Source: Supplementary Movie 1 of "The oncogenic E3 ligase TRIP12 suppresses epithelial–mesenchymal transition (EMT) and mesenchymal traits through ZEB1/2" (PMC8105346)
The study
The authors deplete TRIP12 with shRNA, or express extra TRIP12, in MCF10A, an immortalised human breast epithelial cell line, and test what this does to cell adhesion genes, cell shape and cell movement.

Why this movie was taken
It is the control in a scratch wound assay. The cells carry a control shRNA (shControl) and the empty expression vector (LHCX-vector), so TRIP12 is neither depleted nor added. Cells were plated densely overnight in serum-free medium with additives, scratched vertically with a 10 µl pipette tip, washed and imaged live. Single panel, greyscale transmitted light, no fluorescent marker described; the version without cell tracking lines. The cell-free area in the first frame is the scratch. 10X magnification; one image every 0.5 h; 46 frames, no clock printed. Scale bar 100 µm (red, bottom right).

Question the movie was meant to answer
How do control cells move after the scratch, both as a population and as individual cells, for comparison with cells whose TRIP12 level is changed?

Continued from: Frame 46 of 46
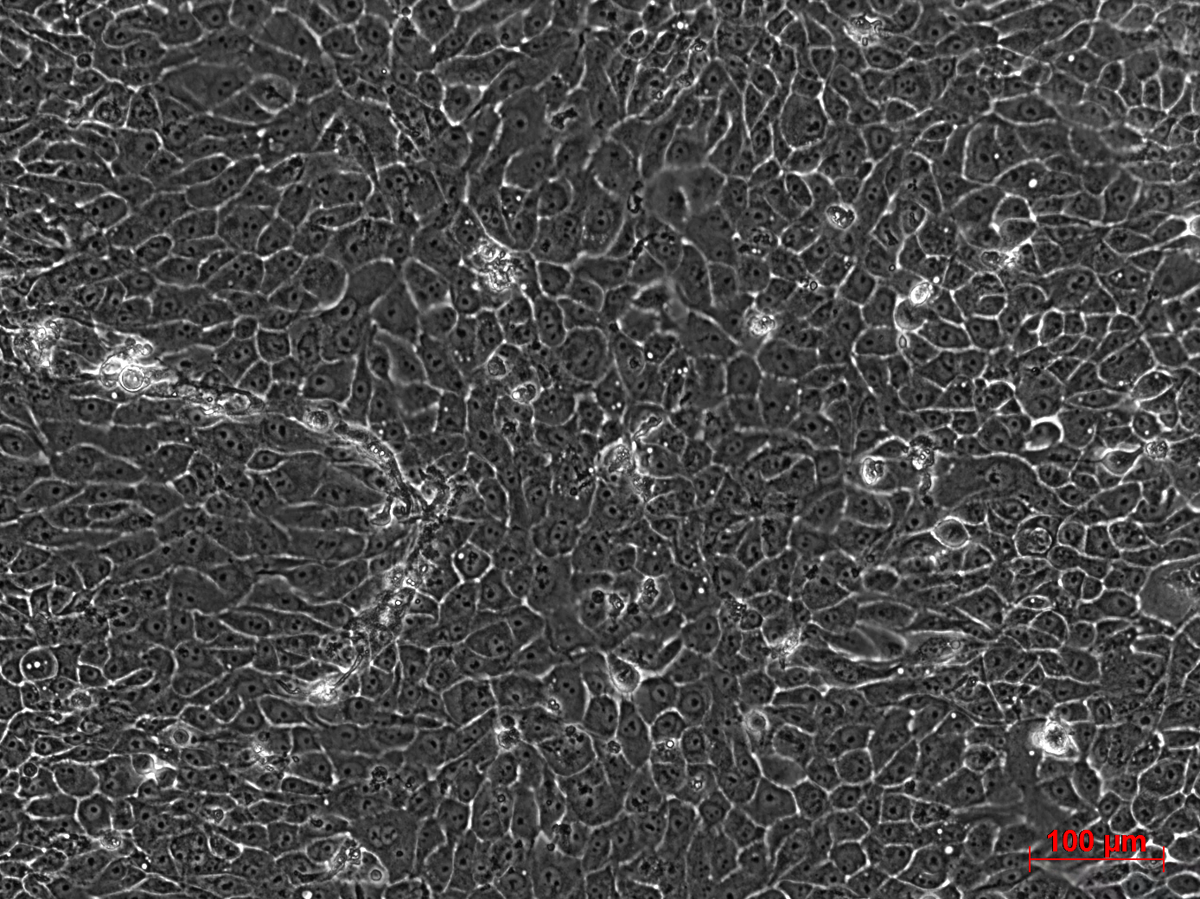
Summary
The scratch removes neighbours from one side of an MCF10A sheet, and cells at the new edges respond by crawling into the gap, probably by actin-driven protrusion. From 0 to 2.5 h, short processes and ruffled fingers turn into net advance. From 2.5 to 12.5 h, leaders surge, stall, retract or turn while followers fill in behind them. Cells deeper in the sheets also move, but less, as expected if junctions pass pull backward, though spreading may add to it. The narrowest gap falls from about 430 µm (4.5 h) to 210 µm (8 h) and 100 µm (11 h), and the fronts meet by 12.5 h. The first bridge then broadens while both sheets keep converging, and between about 14 and 17.5 h cells arriving at the join turn and flow along it. By 16–17 h the wound is nearly covered; the last smooth patch is filled by about 20.5 h. Inward drift fades to about 4 µm/h and cells become more polygonal. Divisions are scattered through the movie (at least nine by 18 h) and become frequent in the closed layer (about six more from 20 to 22.5 h).

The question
As a population, control cells close a 700–750 µm wound as two coupled sheets. Before contact the mean edge advances about 25 µm/h per side, and the closest points 25–30 µm/h, fairly steadily; sheets slow after about 15 h. Frames 1, 17, 26, 36 and 46 show this clearly. As individuals, edge cells are less regular: they can move several times faster in bursts, but reverse, round up or turn along the wound, and most stay tethered (frames 10–30). In the authors' tracked copy of this same field, ten readable cells mostly from near the edges moved about 30–50 µm/h with net displacement 50–75% of path length before contact, then bent along the join and almost stopped. This part is still only partly answered, because half-hour sampling hides short reversals and few cells deep in the sheets are tracked. The movie is one control field, so it sets a baseline and says nothing alone about TRIP12.

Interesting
1. Leaders rarely escape. One crawled about 130 µm, stretched its tail to about 200 µm, then apparently recoiled (frames 20–26), whereas another left its sheet and crossed the gap for about an hour before joining the bridge (frames 23–26). Slow rear release or persistent junctions could limit single-cell migration. The tethering is fairly certain, its cause is not. Imaging labelled E-cadherin and paxillin every few minutes, with ROCK inhibition, would separate the two.

2. A debris strand on the sheet lengthened, its end nearest the join moving about 45 µm in 1.5 h while its rear barely shifted (frames 30–33). The sheet may stretch under pull from the front, in line with the fall in speed with depth. Confidence is moderate, since the strand could slip or unfold. Traction force microscopy, or laser cuts behind the front, would test this.

3. Divisions became frequent only as the layer closed (frames 41–46), many of them away from the join. In other epithelia, stretch promotes division through Piezo1 [PMC12571905], so earlier stretching could be one trigger; a common delay after plating or scratching in growth-factor medium is another. The divisions are secure, the late rise is likely but from one field, and the cause is a guess. H2B and FUCCI reporters, with Piezo1 inhibited or mitosis blocked, would test the link and division's share of closure.

